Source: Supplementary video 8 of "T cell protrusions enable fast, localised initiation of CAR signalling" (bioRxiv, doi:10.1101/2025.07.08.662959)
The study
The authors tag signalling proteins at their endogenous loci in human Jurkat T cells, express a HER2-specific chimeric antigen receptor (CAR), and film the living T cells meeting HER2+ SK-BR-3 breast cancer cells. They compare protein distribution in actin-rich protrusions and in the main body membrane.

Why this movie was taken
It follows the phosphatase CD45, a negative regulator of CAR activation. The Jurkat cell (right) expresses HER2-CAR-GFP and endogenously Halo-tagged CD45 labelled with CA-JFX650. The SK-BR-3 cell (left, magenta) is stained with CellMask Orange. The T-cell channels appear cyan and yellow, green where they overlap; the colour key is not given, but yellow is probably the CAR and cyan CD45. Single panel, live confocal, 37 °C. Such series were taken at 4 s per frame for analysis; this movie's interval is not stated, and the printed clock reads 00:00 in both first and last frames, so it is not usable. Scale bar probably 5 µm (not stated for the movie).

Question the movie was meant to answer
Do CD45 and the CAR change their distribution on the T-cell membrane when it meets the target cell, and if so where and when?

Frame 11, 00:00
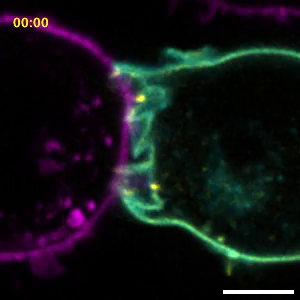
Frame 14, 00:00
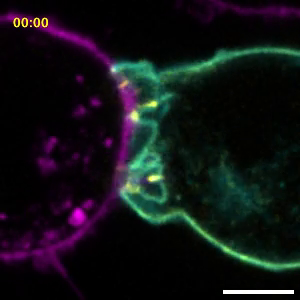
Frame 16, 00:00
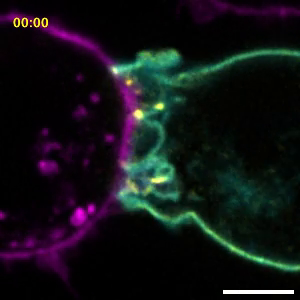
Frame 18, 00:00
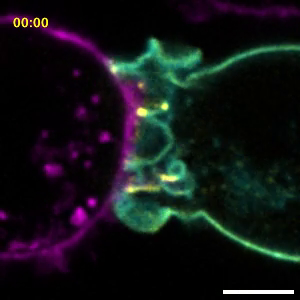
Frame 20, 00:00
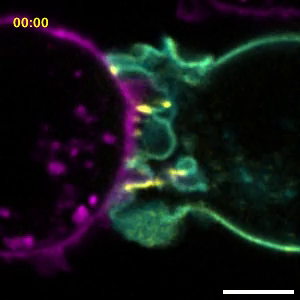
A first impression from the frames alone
The first protrusive contacts appear to set the layout of the final body contact. Frames: CAR-rich foci form at the upper tip, the second protrusion and the lower veil by about frames 14-18. They stay at nearly the same places on the tumour edge to frame 40. Meanwhile the T-cell front bows back, advances and replaces its protrusions with body membrane, and CAR sorting on the body border grows out from where the CAR-rich links join it. Knowledge: CAR synapses are often multifocal rather than a bullseye. Inference: the early protrusion contacts act as fixed seeds, so the mature pattern keeps a memory of where protrusions first landed. The alternative is fixed HER2-rich patches or ruffles on the tumour cell that select both the early and late sites.

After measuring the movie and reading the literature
Early CAR clusters stay put while synapse flattens
In one filmed T cell, three clusters of the engineered receptor that form at its first finger-like contacts stay within about 1 µm of the same spots on the cancer cell for about 100 seconds while the T cell flattens over them, but only 3 of the 6 late clusters trace clearly back to them, and a longer movie loses its early pattern.

When this CAR T cell meets the breast cancer cell it first touches with fingers and veils, and only later presses its body membrane down. Do receptor clusters born at those first contacts fix the pattern of the later contact? The decisive tests (HER2 label, 3D tracking, loss of protrusions) cannot be run on these files, and the one long movie speaks against a lasting pattern.

The pixel observation holds. Along the unwrapped tumour edge, three of three named CAR tracks, near -34, -12 and +25 degrees, run from about frames 13-18 to 40 and wander by 0.5, 0.9 and 0.4 µm, while the T-cell front bows back and returns. The CAR profile at frames 10-20 resembles the final one (r = 0.50-0.65, above shifted controls); at frames 6-8 it does not. CD45 at frames 12-16 matches too, so early agreement partly marks contact sites in general. At the one join measured clearly, CAR sorting reaches neighbouring border a few frames later.

The stronger reading is only partly supported. Of six late peaks, three descend clearly from early contacts, two arguably, one is new. The upper tip slid about 1 µm before clustering and an early spot vanished. One of three foci closely follows tumour-membrane streaks. The movie ends about two minutes after contact.

Of five other movies opened, foci persist in two (videos 5 and 9), partly in video 7, not in video 1; video 2 was not testable. Whole-profile prediction fails at several early frames even in videos 5 and 9. The video 9 CAR cannot signal, so in that cell persistence did not need signalling. In the 12-minute video 1, foci arise beneath flat contact, converge, enter the tumour-membrane layer and disappear.

The best explanation is ordinary: CAR-HER2 binding anchors tight, CD45-poor contacts while body membrane closes around them. The persistence is seen; the anchor and any causal seeding are untested. HER2-rich patches selecting the sites are not excluded, because the tumour stain does not report HER2. Some CAR may be lodged in tumour membrane.

Fig. 5A shows this very cell before and after flattening, without tracking, and the preprint cites hyper-stabilised protrusions. The nearest paper opened, the published version, says hyper-stabilised foci, 'as also observed here', could cause multifocal CAR synapses. Jenkins 2023 reports microvillar contacts that persist, then move inward. Beppler 2023 could not be opened.

The observation is sound and the idea is in print. What is left is a positional measurement in one cell, with a counterexample.

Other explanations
1. Tumour HER2-rich patches or ruffles select early and late sites. For: the second focus moves with magenta streaks; in videos 1 and 9 CAR collects along tumour folds. Against: pre-contact magenta at the three sites is at the 54th, 4th and 77th percentile, and correlates with late CAR at 0.17, or 0.36 at the best shift. CellMask is not HER2, so untested rather than excluded. About 25%, compatible with the main explanation.
2. Geometry: any contacts in a narrow interface look persistent. For: CD45 at f12-16 matches late CAR too, and whole-profile tests often fail early in other movies. Against: in the main movie CAR exceeds the shift control while CD45 loses its match after f20. About 15%.
3. Optical artefact (bleed, drift, saturation). Against: CAR and CD45 separate after f20, the paper's separate-channel crops show the foci, and the tumour edge moves only a few degrees. About 3%.
4. Late foci are CAR lodged in, or pulled into, tumour membrane. For: CAR lies inside the magenta layer late in this movie and in video 1. Could explain part of the immobility. About 20%, not separable here.

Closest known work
PMC13187322 (published EMBO J version; opened, passages read), the nearest: same system; states that hyper-stabilised foci were observed and could cause multifocal CAR synapses. It differs in giving no positional lineage in the passages read. Left as new: only the measured positions and the 3-of-6 descent in one cell.
PMC10036606 (Jenkins 2023; opened, passages read): microvillar close contacts persist through scanning, spreading and synapsing, then move centripetally. Differs in using TCR on supported bilayers; its inward movement resembles video 1.
Beppler et al. 2023, hyper-stabilised CAR microvillar contacts: not found, not read; known from citations in checks.
PMC12265740 (PMC copy of the source preprint): search opening only; text read by DOI.
PMC13440243 (STED of CAR-T synapses; not opened): abstract mentions persistent microvilli-like protrusions on bilayers.
PMC6128830 (Kim 2018; not opened): microvillar particles left on the antigen-presenting cell.

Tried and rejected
A circle fit of the tumour edge per frame was unstable (fitted centre moved by about 20 px), so a fixed centre with a per-frame edge was used. Pre-contact magenta did not predict late foci, but CellMask does not report HER2. CD45 as a control also matched early (f12-16), so the early match is not CAR-specific. The whole-profile test, which works in the main movie, fails at several early frames in videos 5, 7 and 9 and throughout f6-38 in video 1. The shift null uses autocorrelated profiles from one cell and is descriptive only. The claim that all three foci were set at first touch was rejected for the upper one. A search for HER2 in SK-BR-3 ruffles gave no direct test.

